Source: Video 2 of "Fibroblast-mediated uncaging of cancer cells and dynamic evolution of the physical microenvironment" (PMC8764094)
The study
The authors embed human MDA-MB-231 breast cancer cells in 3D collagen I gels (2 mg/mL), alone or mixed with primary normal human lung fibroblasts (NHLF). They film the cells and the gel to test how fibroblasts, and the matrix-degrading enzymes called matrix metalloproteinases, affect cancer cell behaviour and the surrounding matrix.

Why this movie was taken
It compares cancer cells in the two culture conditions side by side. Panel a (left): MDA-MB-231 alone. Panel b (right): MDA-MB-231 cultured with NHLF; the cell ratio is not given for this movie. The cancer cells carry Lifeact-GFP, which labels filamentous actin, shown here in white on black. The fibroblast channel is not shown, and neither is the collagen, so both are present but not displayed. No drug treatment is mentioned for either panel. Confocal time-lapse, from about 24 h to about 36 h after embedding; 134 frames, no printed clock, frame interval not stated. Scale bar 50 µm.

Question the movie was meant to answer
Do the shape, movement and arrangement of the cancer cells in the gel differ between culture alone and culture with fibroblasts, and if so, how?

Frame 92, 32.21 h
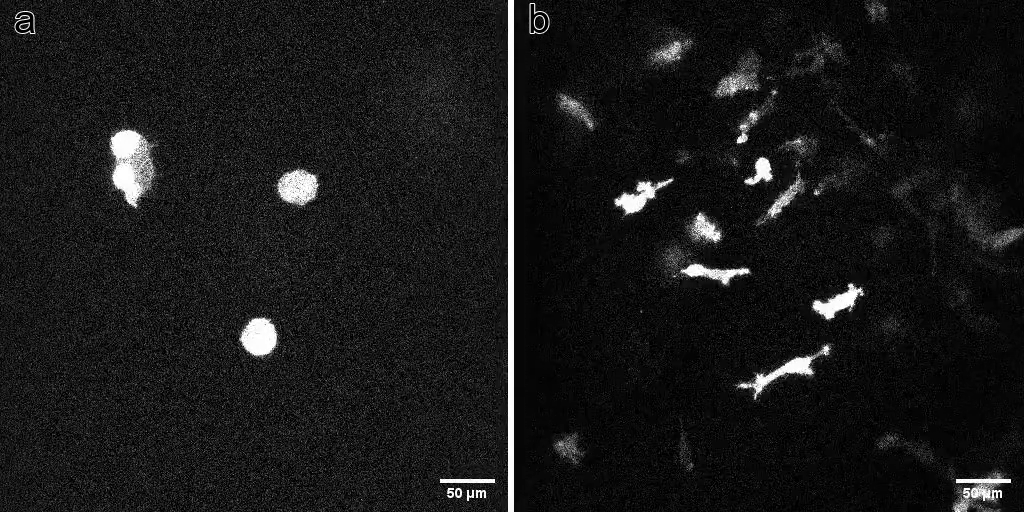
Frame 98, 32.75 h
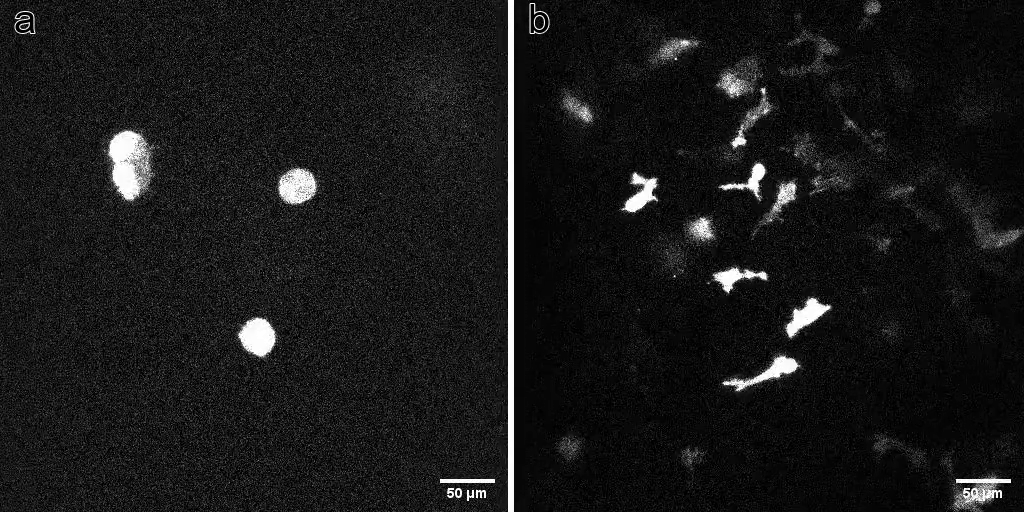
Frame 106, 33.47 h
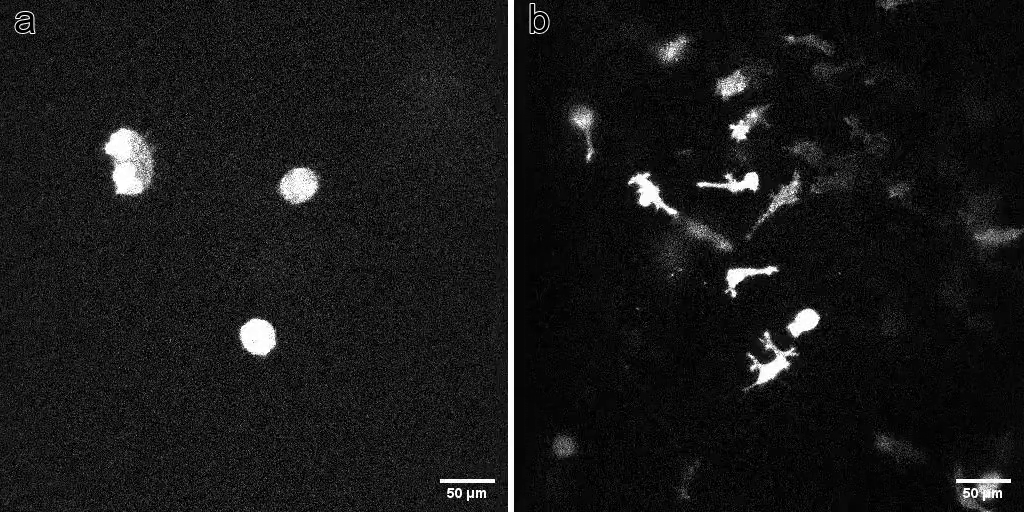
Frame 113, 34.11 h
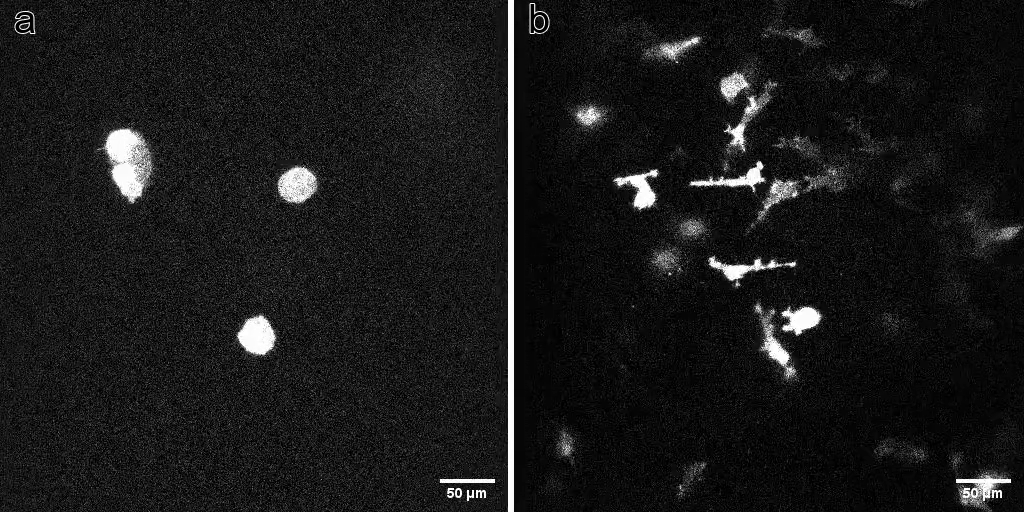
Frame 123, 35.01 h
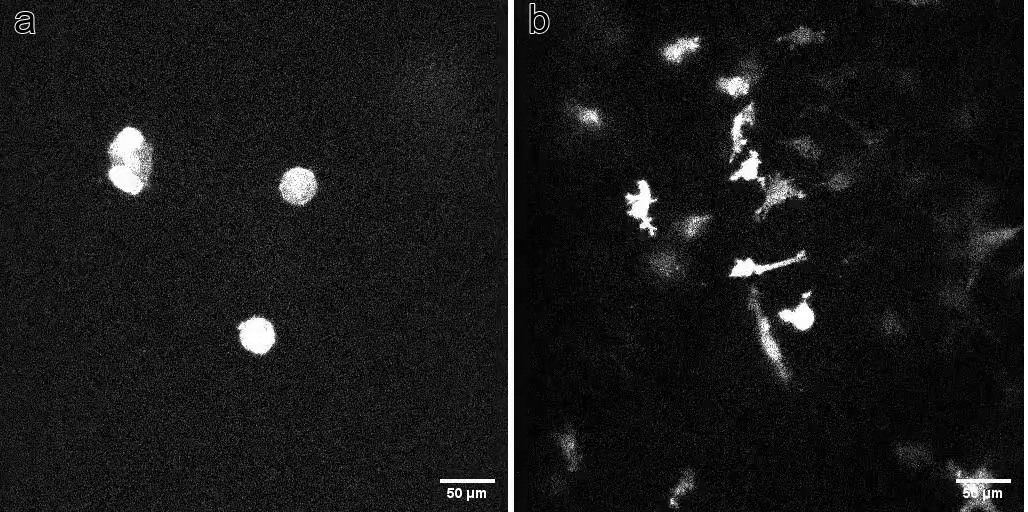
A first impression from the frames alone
A migrating cell may leave Lifeact-positive specks behind, fixed in the gel. Seen: at 32.21 h, two tiny sharp specks lie at the rear end of the bar-shaped cell. As its rear retracts and the cell moves off, specks stay near the old rear position at 32.57, 32.84, 33.20 and 33.47 h. One or more remain near there late in the movie. They shift only slightly, much like another slow isolated speck, so they look anchored to the matrix. Known: migrating cells can leave retraction-fibre fragments and migrasomes at the rear. Inference: forced rear release here may tear off actin-bearing membrane, which would be a physical trace of the failed grip. The main alternative is granules or apoptotic fragments belonging to the hazy round cell at the same place. The notes do not describe these specks.

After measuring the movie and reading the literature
Crawling cancer cells leave glowing specks behind
In one film, two cancer cells pulling in their tips in a collagen gel left four tiny glowing specks behind, one of them first seen on a thin beaded thread to its cell, and the specks stayed near those spots until late in the film.

First, what cannot be tested: nothing here measures force, adhesion, membrane or collagen, so the idea that a failed grip tears the rear is untested. The one other usable film, Supplementary Video 1, showed no such specks although planted ones were found 214 of 216 times. The claim is therefore limited to two cells in one film.

In that film the rear does not come away cleanly. The bar-shaped cell begins to pull in its rear at frame 88. At frame 89 a bright point stands where a rear prong had been (P1). At frame 93 a second point (P2) is the end of a thin beaded thread to the cell; by frames 94-95 the thread has gone and the point remains. At frame 98 the same cell leaves a third at a later rear tip. A second cell leaves a fainter fourth when its long tip retracts, frames 119-121.

A blind search gives an unselected count. Its 11 tracks are 8 specks: 4 were there at frame 1 and 4 were born during the film. All 4 of 4 born in the film arose at a withdrawing tip. How many retractions leave nothing was not counted.

They were not lying there beforehand: the P3 site was empty in 80 of 80 cell-free frames and P1 in 17 of 17. P2 could be tested in only 2. The test is imperfect, since it found a known old speck in only 38 of 85 frames; random windows pass 0.33% of the time. The fourth site was also empty before.

The main rival is the hazy cell. One measurement supports it: with slow drift removed, P1's sideways motion follows the haze (r=0.65) better than the distant speck (0.21). P1's vertical motion does the reverse (-0.33 and 0.70), and P2 follows the distant speck more, weakly. The specks are sharp where that cell is blurred, P2 is threaded to the bar cell, and P3 averages 42 px from the haze. Net shifts differ among specks, so 'nearly fixed' is seen, but 'anchored to the gel' is inferred.

The paper uses matrix-bound fluorescent debris as gel markers, with a rule that would exclude these late-born specks; nothing in the text read or figures viewed describes their birth. Fig 5 was not viewed.

Deposits left behind migrating cells are known in 3D collagen and around MDA-MB-231 cells in mice, as are migrasomes held in place after fibres break. What is left as new is small: Lifeact-GFP-bearing remnants seen separating from MDA-MB-231 tips in co-culture.

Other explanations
1) Granules or fragments of the hazy cell: about 0.07 for P1-P2, not for P3-P4. For: both lie at its edge, and P1 x follows the haze even with C accounted for (r=0.70; detrended 0.65), so shared gel drift does not remove this link. Against: specks are sharp and the haze is not; P2 is threaded to the bar cell; P1 y and P2 do not follow the haze; P3 is on average 42 px from it; P4 is elsewhere.
2) Old debris uncovered or drifting into focus: about 0.04. For: 4 old specks exist here, and P2's site was testable in only 2 frames. Against: P1 0/17 and P3 0/80 before; thread on P2.
3) Noise or compression: under 0.01.
4) Exosome deposits: about 0.05; published ones lacked the membrane marker and were seen by CD63.
5) Still joined by a thread too dim to see: not excluded early on.

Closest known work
Nearest, opened (passages): PMC7190671. Same: fixed puncta left behind migrating HT1080 cells, also filmed in 3D collagen; puncta around MDA-MB-231 in mice, some on collagen, often beside retraction fibres or filopodia. Differs: CD63 exosome label; HT1080 deposits lacked the CaaX membrane marker. Left as new here: only that MDA-MB-231 remnants carry Lifeact-GFP signal and can be seen separating at the tip in a 3D fibroblast co-culture.
PMC5674152 (opened, passages): migrasomes stay put through integrins after fibres break; 2D, TSPAN4.
PMC9091308 (opened, passages): EV-rich trails and rear fibres in MCF10CA breast cancer cells, mostly 2D.
PMC10431708 (opened, passages): fibroblast membrane tracks in 2D and 3D collagen, without F-actin.
PMC11473597 (opened, passages): migrasome review.
PMC10200693 (abstract opening only): integrin-ESCRT patches left behind.

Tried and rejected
First spot detector swamped by cell edges and border; a check returned nothing; replaced by a check. 'Specks all ride with C' was rejected: detrended correlations and net shifts do not support rigid co-motion. The claim that the specks mark debris used by the authors was dropped: their 80% rule would exclude these. Panel a is not a valid control (static cells, poor sensitivity). Haze centroid comes from a fixed window and is noisy. Control C accepted in 121/134 fits, 96 used for drift; it is absent for stretches, so absence tests are imperfect. Not run: count of retractions that leave nothing.

